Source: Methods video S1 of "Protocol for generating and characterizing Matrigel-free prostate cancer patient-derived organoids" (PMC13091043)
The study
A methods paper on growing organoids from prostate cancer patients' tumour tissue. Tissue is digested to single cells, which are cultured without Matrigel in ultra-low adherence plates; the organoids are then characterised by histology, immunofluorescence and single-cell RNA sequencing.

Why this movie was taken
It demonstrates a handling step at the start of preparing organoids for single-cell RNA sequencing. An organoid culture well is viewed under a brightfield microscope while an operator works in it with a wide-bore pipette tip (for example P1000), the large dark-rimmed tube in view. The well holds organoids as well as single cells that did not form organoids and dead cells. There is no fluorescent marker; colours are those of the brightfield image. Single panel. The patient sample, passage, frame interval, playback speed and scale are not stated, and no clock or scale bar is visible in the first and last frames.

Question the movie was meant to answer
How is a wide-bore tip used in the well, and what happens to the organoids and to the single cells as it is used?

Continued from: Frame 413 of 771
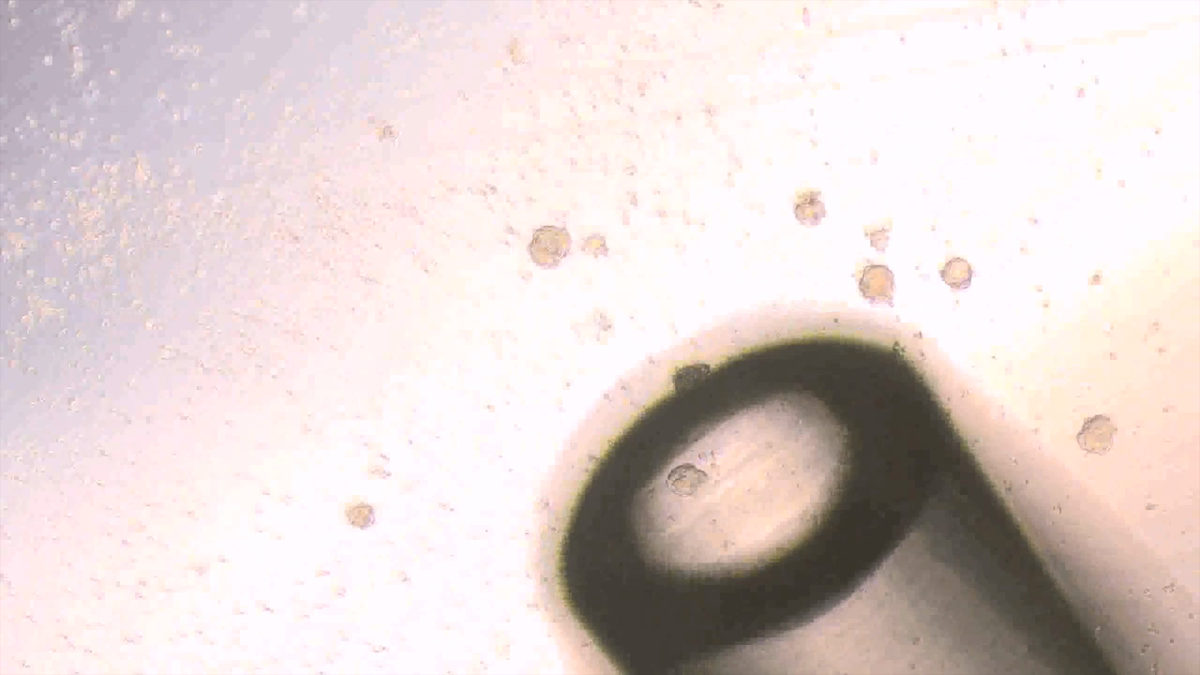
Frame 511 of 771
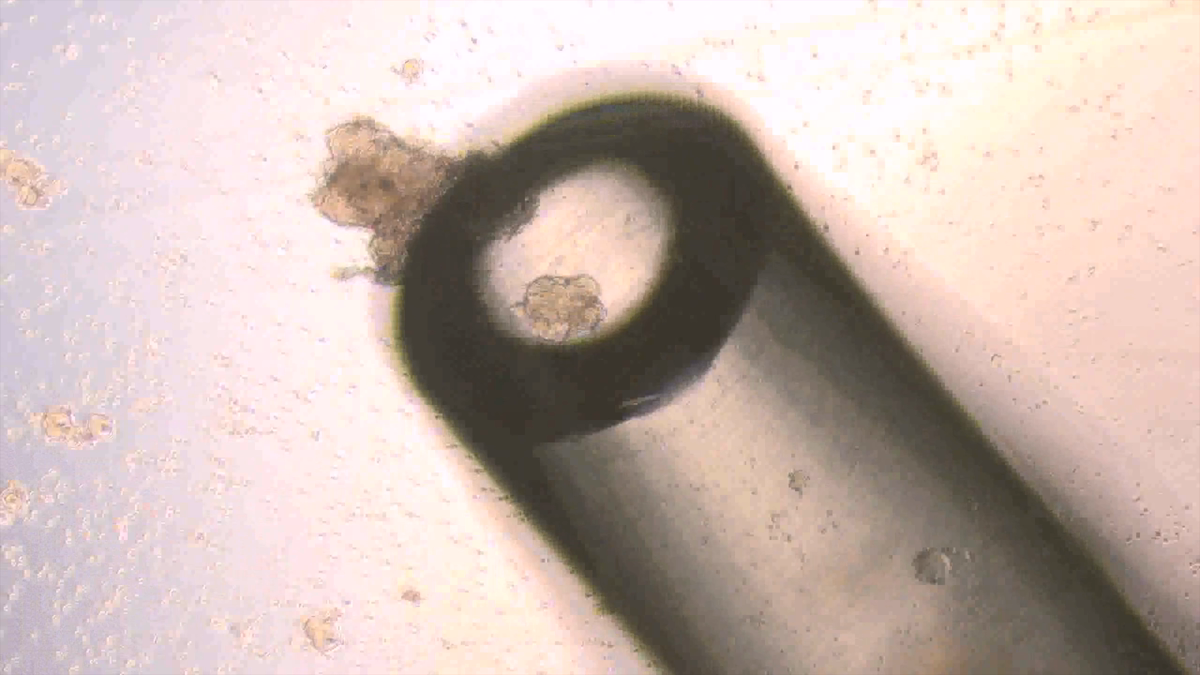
The wide-bore tip is now collecting larger, more irregular tissue than the single round organoids. First, it settled on the last sparse group: two organoids and a smaller body came together in the opening, then left it, and a small clump followed and cleared in turn, so most of that group was probably aspirated. An organoid uncovered beside the rim had lain in that same spot before the tip arrived, so it was simply hidden, and the neighbour farther off also kept its place.

The view then moved to large lobed clumps. Two lay in the mouth with ragged dark material under the rim, then one remained as a brown blur appeared in the shaft, and then the opening emptied while the blur shifted farther along, most likely clumps travelling up the bore.

After another move, a lobed organoid sits in or beneath the opening, its bulges suggesting several spheroids joined together. A ragged, darker mass straddles the rim, probably fused organoids with trapped dead cells and debris. It seems about as wide as the opening, so a narrower tip would probably shear it. No piece visibly breaks away, and loose cells still cover the floor.

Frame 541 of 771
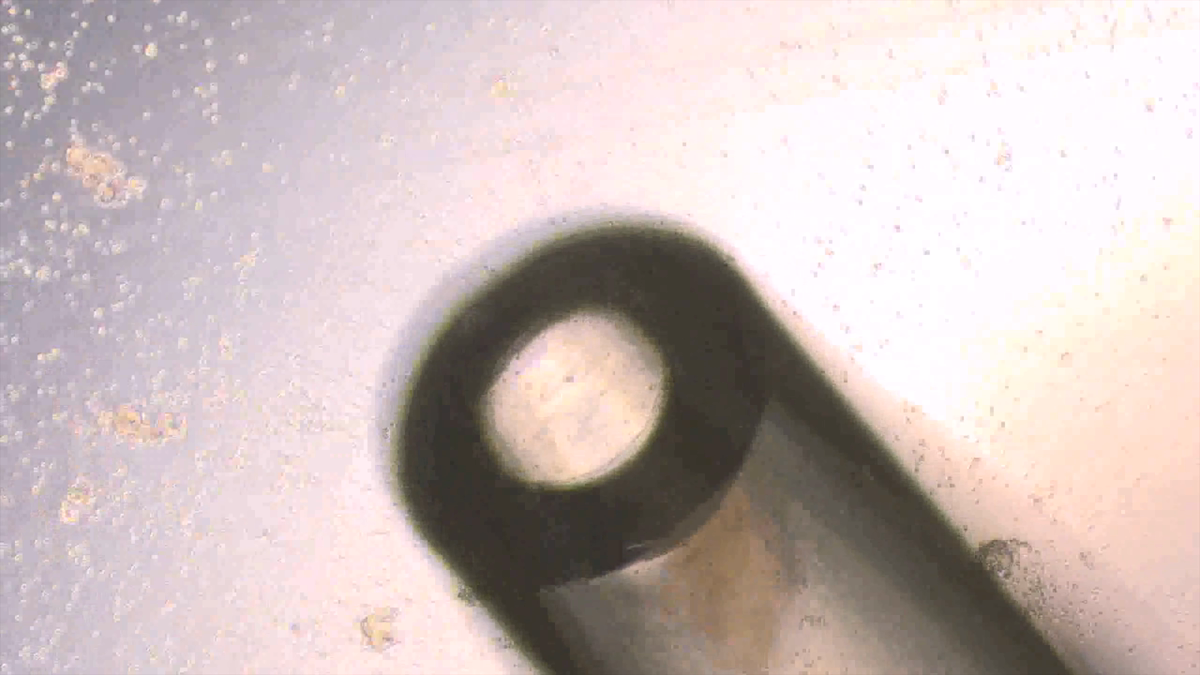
The wide-bore tip now takes in the largest tissue yet, quickly at first and then gently. The lobed organoid blurs as it lifts, the ragged mass is drawn under the rim, and both are soon gone from the floor; a blurred brown body fills part of the opening, with another piece already showing in the shaft. The mouth then clears and the brown tissue lengthens step by step along the shaft. It moves with the tip, while an organoid seen through the shaft stays on the floor and emerges beyond its edge, so the brown tissue is almost certainly inside the bore.

The wide mouth thus admits clumps nearly its own width. The lengthening may reflect separate pieces stringing out, soft tissue deforming in the flow, or more tissue emerging past the dark rim; blur prevents checking for tearing.

The ragged mass leaves no obvious fragments where it lay. Small organoids and many loose cells farther away hold position, so uptake remains local and favours large aggregates.

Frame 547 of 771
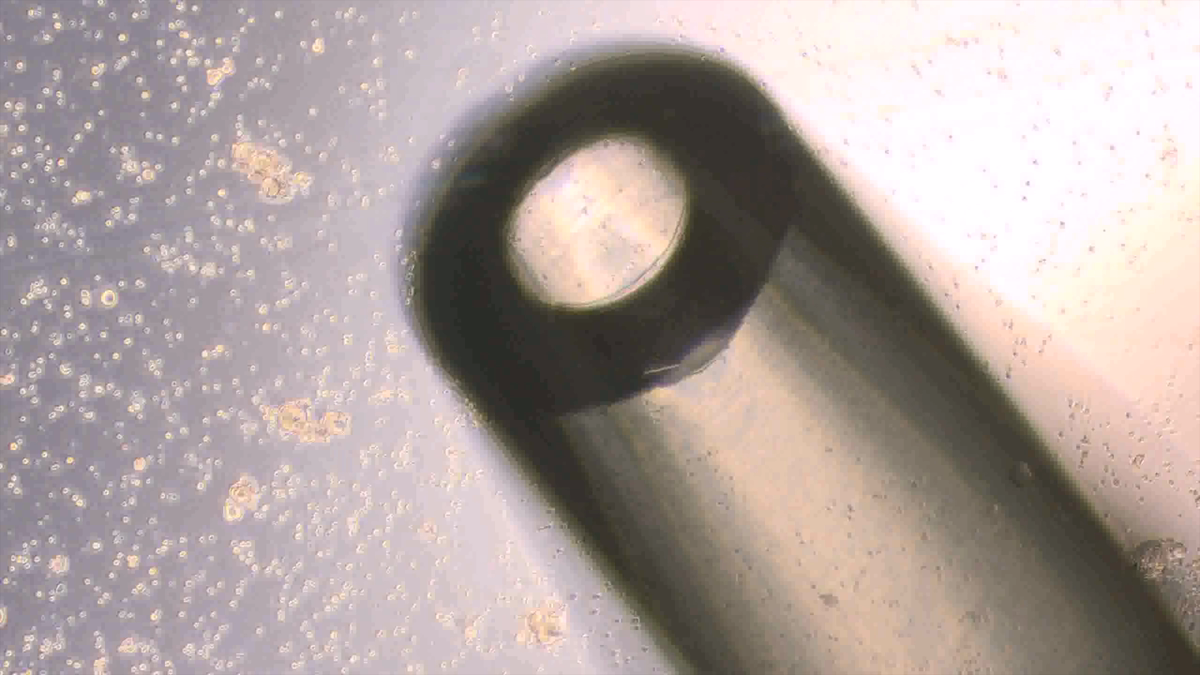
The captured tissue now travels farther up the wide bore. The brown body in the shaft spreads into a softer, mottled patch reaching farther from the mouth. It then disappears within a few frames, although more of the shaft has come into view. Nothing reappears at the opening or on the floor nearby, so suction most likely carried it inward rather than expelling it. The mottling could mean several organoids separating in the flow or loosely bound tissue deforming; blur leaves either possible, and damage cannot be ruled out.

The uncollected population stays put. The lobed organoids and the debris clump by the shaft shift together as the field moves, keeping their spacing and outlines, so flow is not pulling them in.

The opening shows only fine particles, probably loose or dead cells beneath it. Many single cells remain across the floor, looking sharper under the altered lighting rather than newly shed, which again fits uptake that favours large aggregates.

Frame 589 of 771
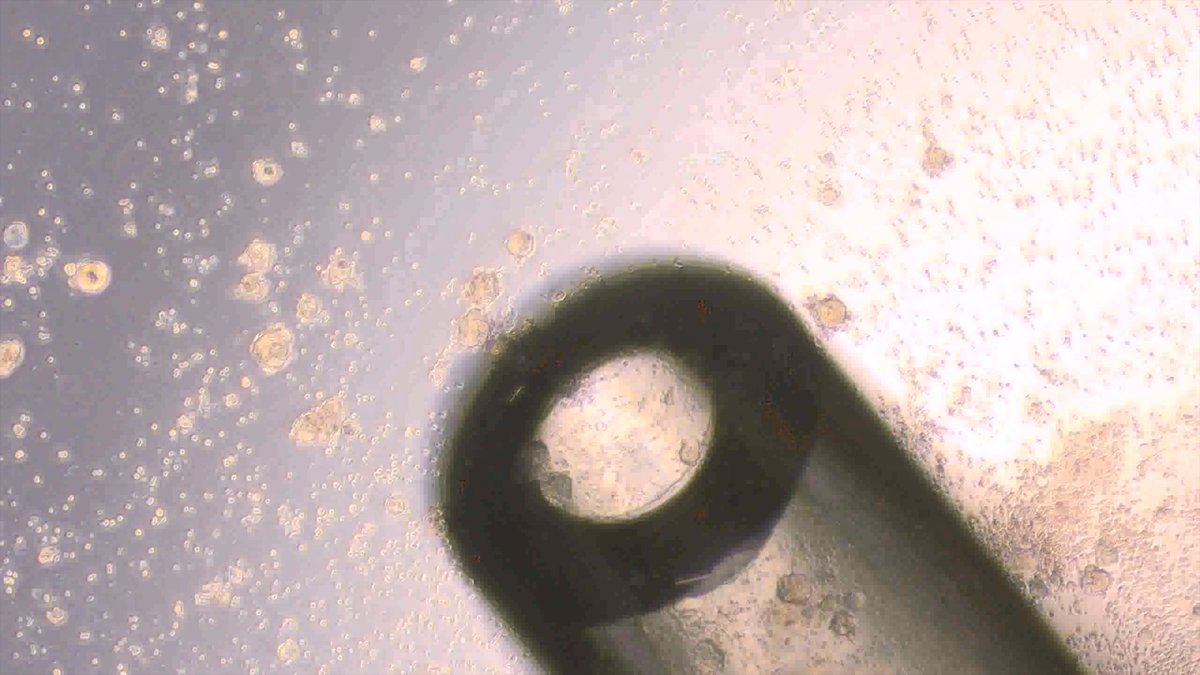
Suction is now collecting a fresh group of mostly round organoids, after the view moved to another part of the well. Several first appear within the opening. The tip then shifts, and a brown blur briefly crosses its shaft, probably captured tissue moving up the bore. Next, organoids line the inner rim and pack closer together with their outlines intact. When the tip backs away, the floor where some of them lay is uncovered and holds only loose cells, so these were probably aspirated.

With the field now still, the pull can be graded. Organoids that seem to be the former nearest neighbours now lie two or more diameters closer to the mouth, those behind them crept less than one, and distant ones stayed put. Drag therefore falls steeply with distance.

Single cells still carpet the cleared floor, and a dense granular mat beside the shaft remains, again showing enrichment rather than purification. A few organoids newly edge the opening, but may still be on the floor.

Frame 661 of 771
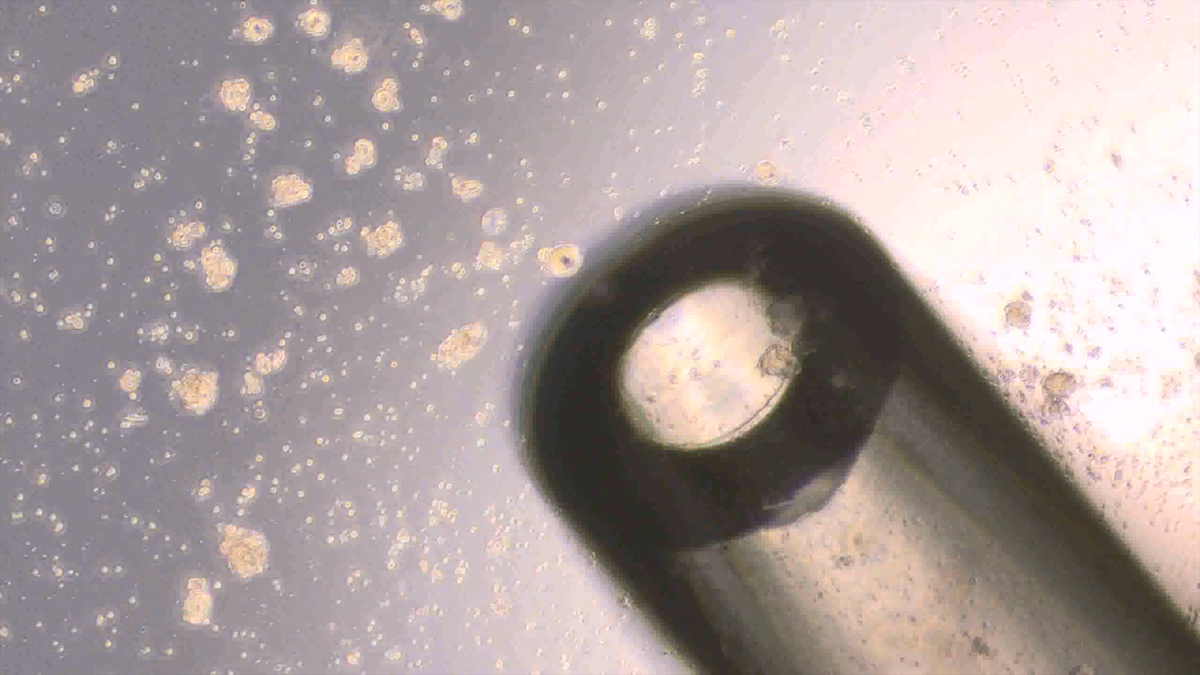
The wide-bore tip first spares organoids hidden beneath it, then collects many of them in a second sweep. When the tip backs off, a touching chain and a pair of organoids appear on floor its rim had covered, so organoids edging the opening before were not necessarily captured. As the tip advances again, several gather in the mouth as separate, rounded bodies, then thin out. A second withdrawal shows that the chain and most nearby organoids are gone, probably aspirated, though two or three remain, perhaps dragged toward the mouth but left behind. None visibly breaks.

The dark-centred organoid farther out kept its place throughout, again showing that the pull is local. The field then moves, bringing it and its neighbours to the rim at the same spacing; the many organoids beyond were therefore already there.

Loose cells still carpet the cleared floor, again showing incomplete enrichment. One organoid now overlaps the inner rim, with a blurred body beside it; the blurred one may be higher, inside the bore.

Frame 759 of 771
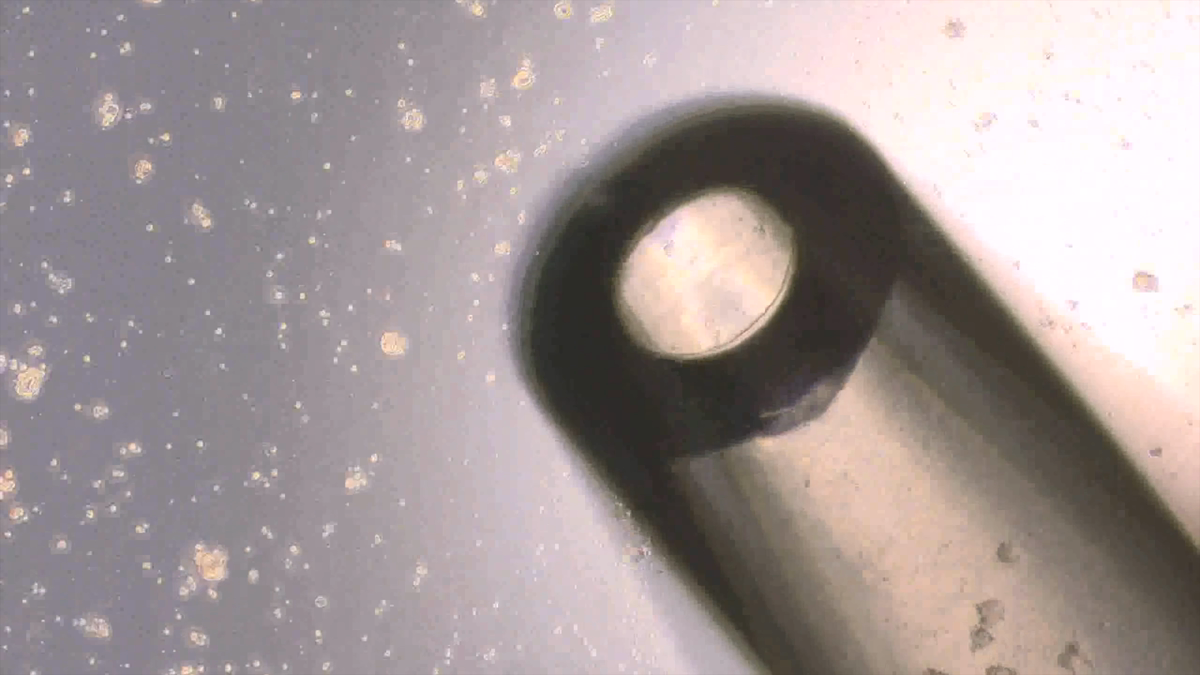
The tip is harvesting the remaining organoids in small batches, with loose local pull rather than a sweep of the well. The cluster that emerges beside the shaft had lain beneath it, and the organoid next framed by the opening matches one already on the floor, so neither shows capture.

As the tip then works almost in place, two or three organoids just ahead of the rim creep roughly a diameter toward it, while the cluster beside the shaft and a large organoid farther back hold still. Once the tip advances onto them, about four rounded bodies occupy the mouth, and then it clears to fine particles. Most were probably aspirated, although an organoid at the shaft's edge, close to where the mouth stood, may have been left behind.

The spared cluster now shows through the shaft, still grouped on the floor, so passing overhead does not lift tissue. Visible organoids stay whole. Loose cells persist among the sparser, mostly smaller organoids here, supporting enrichment without purification.

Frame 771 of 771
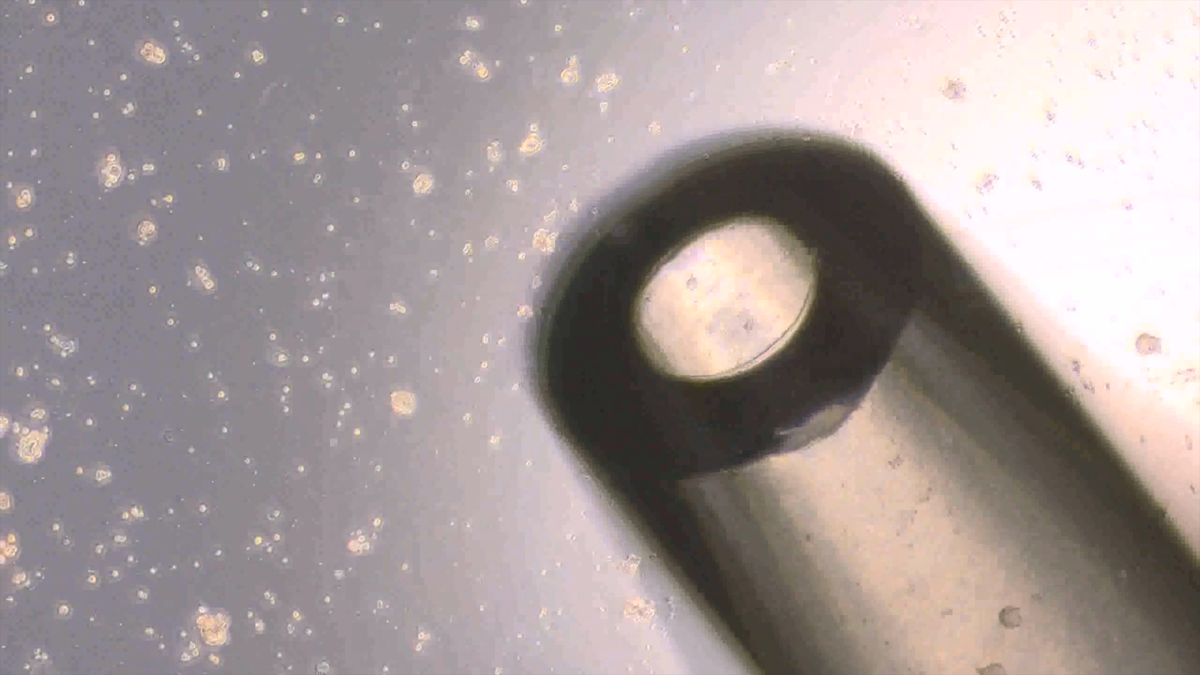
The wide-bore tip gives one last weak, local pull and captures nothing visibly before the movie ends. As the tip shifts and the field moves with it, a small organoid ahead of the rim ends up one to two diameters closer to it, while its farther neighbours creep only a fraction of a diameter. Organoids beside and beneath the shaft keep their places. The motion then nearly stops, so this was probably a brief draw, or fluid dragged by the moving tip. A few small cells or clumps now show in the opening, but they may lie on the floor below it.

Many single cells and small organoids remain, with a few larger ones, on floor the tip has mostly not visited, so they do not show that small organoids escape suction. Across the movie, gentle flow through a wide mouth gathers organoids of all sizes near it, with no clear break-up, while leaving many loose cells behind. That is enrichment, not purification: cell viability, loose cells taken up and damage inside the bore cannot be judged here.

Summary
Prostate tumour cells in this well exist as cohesive organoids and as a carpet of loose single cells, some dead. Without Matrigel, the organoids probably hold together by cell-cell adhesion and rest loosely on the floor, so gentle flow can move them whole. Frame interval is unknown, so times are frame numbers; each picture is repeated for several frames, so shorter pauses and bursts cannot be read.

Between frames 1 and 99, suction cleared organoids and loose cells together beside the mouth; the dark-cored organoid slid to the rim, showed whole in the opening and left up the shaft (frames 11–33). By frame 135, crowded organoids had left the mouth while distant ones barely moved. By frame 249, most of the crowded group was gone but many single cells remained. Sparser organoids were collected through frame 413, and clumps up to nearly the width of the mouth at about frames 461–547. Further rounds on fresh areas (frames 589–759) took many nearby organoids and missed some. The movie ends at frame 771 with a weak local pull and small organoids and single cells left. Organoids probably respond more than single cells because they stand higher in the flow.

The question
The movie answers partly. The operator brings the wide mouth close to organoids on the floor and draws, probably in short pulls, moving from group to group (frames 99–135, 249, 413, 589–661). Organoids within a few diameters slide in whole; distant ones stay. At frames 127–135 one organoid slid about two diameters while single cells behind it kept their places, which shows the selectivity directly. Many loose cells remain on cleared floor (frames 249, 343, 413, 589), so organoids are enriched, but frame 99 shows loose cells taken too.

Being framed by the opening is not proof of capture, since organoids on the floor show through it (frames 141–147, 311); disappearance from newly uncovered floor is stronger evidence (frames 141, 413, 661). Brown tissue moving with the shaft (frames 541–545) supports uptake. Purity, viability and damage inside the bore are not shown, nor is the collected sample.

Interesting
1. The single cells left behind may not be only dead or unlucky. In colon cancer lines, cells excluded from spheroids had lost adhesion proteins such as E-cadherin or α-catenin, kept that state and could be expanded (PMC5773514). Collecting organoids alone could then leave out a low-adhesion tumour state. Low confidence, since nothing here reports viability or adhesion. Test: stain the residual cells for viability and E-cadherin, and sequence collected and residual fractions.

2. One large organoid has a very dark centre and a clear pocket (frame 1), and it was collected. This could be a necrotic core with a lumen or cyst, and would add dying cells to the sample. Low confidence, since thickness or trapped debris could look similar. Test: section such organoids, stain for cleaved caspase-3, a hypoxia marker and apical polarity proteins.

3. Contact seems to matter for how organoids travel. A touching pair slid into the mouth and vanished together (frames 329–337), and lobed clumps were taken up as large pieces (frames 511–541), whereas neighbours separated by a narrow gap moved independently (frames 335–345). Contact may mean adhesion and precede fusion, which would mix clones. Low to moderate confidence, because the pair may simply have shared the same flow. Test: co-culture differently labelled organoids, follow them by time-lapse, and stain E-cadherin at the contacts.

